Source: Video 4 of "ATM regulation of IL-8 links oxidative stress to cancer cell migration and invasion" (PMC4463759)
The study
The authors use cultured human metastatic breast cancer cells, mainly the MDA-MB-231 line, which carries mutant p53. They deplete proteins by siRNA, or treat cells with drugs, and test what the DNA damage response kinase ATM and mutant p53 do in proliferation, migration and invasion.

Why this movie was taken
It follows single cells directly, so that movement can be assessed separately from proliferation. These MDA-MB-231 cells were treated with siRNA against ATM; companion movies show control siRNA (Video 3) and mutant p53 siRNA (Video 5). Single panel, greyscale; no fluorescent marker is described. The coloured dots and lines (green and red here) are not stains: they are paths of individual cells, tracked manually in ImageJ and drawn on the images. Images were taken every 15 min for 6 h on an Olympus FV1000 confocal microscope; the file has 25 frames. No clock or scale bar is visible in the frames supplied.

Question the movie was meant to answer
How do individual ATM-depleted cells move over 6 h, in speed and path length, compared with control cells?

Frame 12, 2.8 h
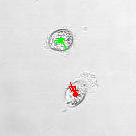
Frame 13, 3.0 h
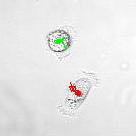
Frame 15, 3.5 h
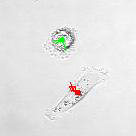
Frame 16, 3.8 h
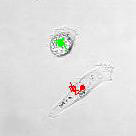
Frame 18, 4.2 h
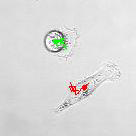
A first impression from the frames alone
After recoil the front regrows in one step over ground that first took more than an hour to cover. Seen: the first outgrowth at this end starts between 2.5 and 2.8 h and gains ground gradually until about 3.8-4.0 h. After the recoil to a compact body at 5.5 h, a broad spindle with a splayed front again reaches about the same frontier by 5.8 h, an advance of very roughly two round-cell diameters in 15 min. Known: retraction fibres and residual adhesions can guide and speed re-spreading. Inference: the substrate or surviving fine fibres may hold a track that makes the second extension much faster, so the apparent directional memory could lie outside the cell body. Retained cortical or microtubule polarity is the alternative.

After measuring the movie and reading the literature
A cancer cell springs back to its old reach
One breast cancer cell that took up to two hours to stretch out one way snapped back and then, within 15 minutes, reached almost as far again, but mostly because the whole cell shifted forward: it lengthened no faster than the first time.

The control that the interpretation needs, a compact cell re-extending onto ground it has never visited, occurs 0 times in this movie, so external memory cannot be tested here. The one test that can be run, lengthening rate, came out against it.

The lower of the two ATM-depleted cells first spreads slowly into a spindle. Its upper-right end needed 1.5 h to go from 18 to 51 px and 2 h to reach its maximum of 56 px. After collapsing to 26 px at 5.5 h it was at 54 px one frame later, whichever axis angle was used. Seven forward steps onto fresh ground gained 2-10 px; the two onto revisited ground gained 14 and 28 px. So the reader's observation stands, for one cell of two. The upper cell never moved its edge more than 8 px in a step.

The description needs correcting. The gain is a little over one round-cell diameter, not two, and most of it is not protrusion. In both return steps the rear came up too, by 11 and 16 px. The cell itself lengthened by 4 and 13 px, about what it managed on the first pass (up to 12 px). The first outgrowth was slower at the front largely because the rear was extending the other way. The cell also collapses as fast as it returns, and does so again in the last frame.

Is there a track on the ground? At 5.5 h, texture beyond 32 px is within the range seen before any visit. There is an excess close to the body, and in the last frame a small one at 32-40 px (2.5 against at most 1.8 before), so short or fine fibres are possible. In control Video 3, three body shifts of 26-32 px end 14-31 px from that cell's earlier positions, so speed does not require an earlier visit by that cell's body; but the two cells touch, and the neighbour had been there. Video 5 shows no such event by eye.

The simplest reading is recoil and re-extension of a whole cell along an axis it keeps, perhaps with a livelier state late in the movie. That cause is inferred. Footprint memory is precedented in MDCK cells on printed lines, and shuttling in MDA-MB-231 cells is known on patterned substrates. The paper reports speed and path only; Fig. 3D prints the 4 h and 6 h states without the step between. This is one confounded case of a known kind.

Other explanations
1. Footprint or residual adhesions speed the return (about 20%). The test it needs is a compact cell extending as quickly, or not, onto ground never visited: 0 such events in Video 4, so it cannot be run. For: front steps 2 of 2 faster on revisited ground; frontier regained twice at 54 px (earlier maximum 56); cells move faster on conditioned substrate in PMC8257581. Against: lengthening rate is not faster than in the first pass. 
2. Surviving fibres on the path (about 10%). Test: texture in the corridor against pre-visit frames 1-10 and a side strip. For: frame 23 near the body (24-32 px) 3.1 against side 1.3 and pre-visit 1.1-1.5; frame 25 at 24-32 px 2.7 (side 1.6), and at 32-40 px 2.5 against side 1.2 and pre-visit 0.7-1.8. Against: frame 23, the frame that matters, at 32-40 px 1.7 and at 40-50 px 1.6, both inside the pre-visit range, though 1.7 exceeds its side strip (0.9). Seen processes in 7 of 8 extended frames read 7-19 at 40-50 px (the exception, frame 20, reads 2.3). Finer fibres than about 0.7 µm per pixel are not excluded. 
3. The cell became more dynamic after about 4.5 h (about 25%, overlapping with recoil). For: collapse and return are both fast and both late. Against: nothing decisive; time and prior visit cannot be separated in one cell. 
4. Artefact (under 5%): overlay, drift, splice; see observation details.

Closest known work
PMC8257581 (passages opened) is nearest. Same: cells oscillate inside ground they have visited, run in a compact form and reverse near its edge; conditioned substrate raises speed and spreading. Differs: MDCK cells on printed lines with conditioned-substrate controls; here one siATM MDA-MB-231 cell on unpatterned glass, no control. 
PMC12392504 (passages opened): a model of MDA-MB-231 cells hopping persistently between two adhesive squares while staying stationary on average on rectangles, from polarity and geometry with no footprint stated in the passages read. Same cell line and reversals; differs in imposed geometry. 
PMC10724141 (search abstract only): Rho/Rac crosstalk in protrusion-retraction cycles. 
Left as new: only the single instance, with its front and rear measurements, in an unpatterned siATM cell.

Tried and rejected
Whole-field fresh against revisited reach: in Video 4 the 23->24 revisited reach was 27.6 px and fresh reach in frames 1-20 was at most 11.3 px, but frames 20->21 and 24->25 gave fresh reaches of 17.0 and 20.6 px on small areas (51 and 49 pixels), which speaks against speed belonging to revisited ground only. Video 5 values of 30-45 px there, and jumps of 59-90 px in a check, are most likely mask merging (component areas swing from 213 to 3,430 px), so Video 5 is judged by eye and by its dot tracks (steps of at most 6 px). The first texture test gave NaN and was replaced. Automatic dot tracking failed on dense trails: Video 3 after frame 16 and Video 1 magenta were discarded. Videos 1-2 contain 25-37 px steps away from earlier positions, but crowding leaves identity uncertain. Searches for stick-slip, retraction-induced protrusion and retraction-fibre guidance gave no closer paper.

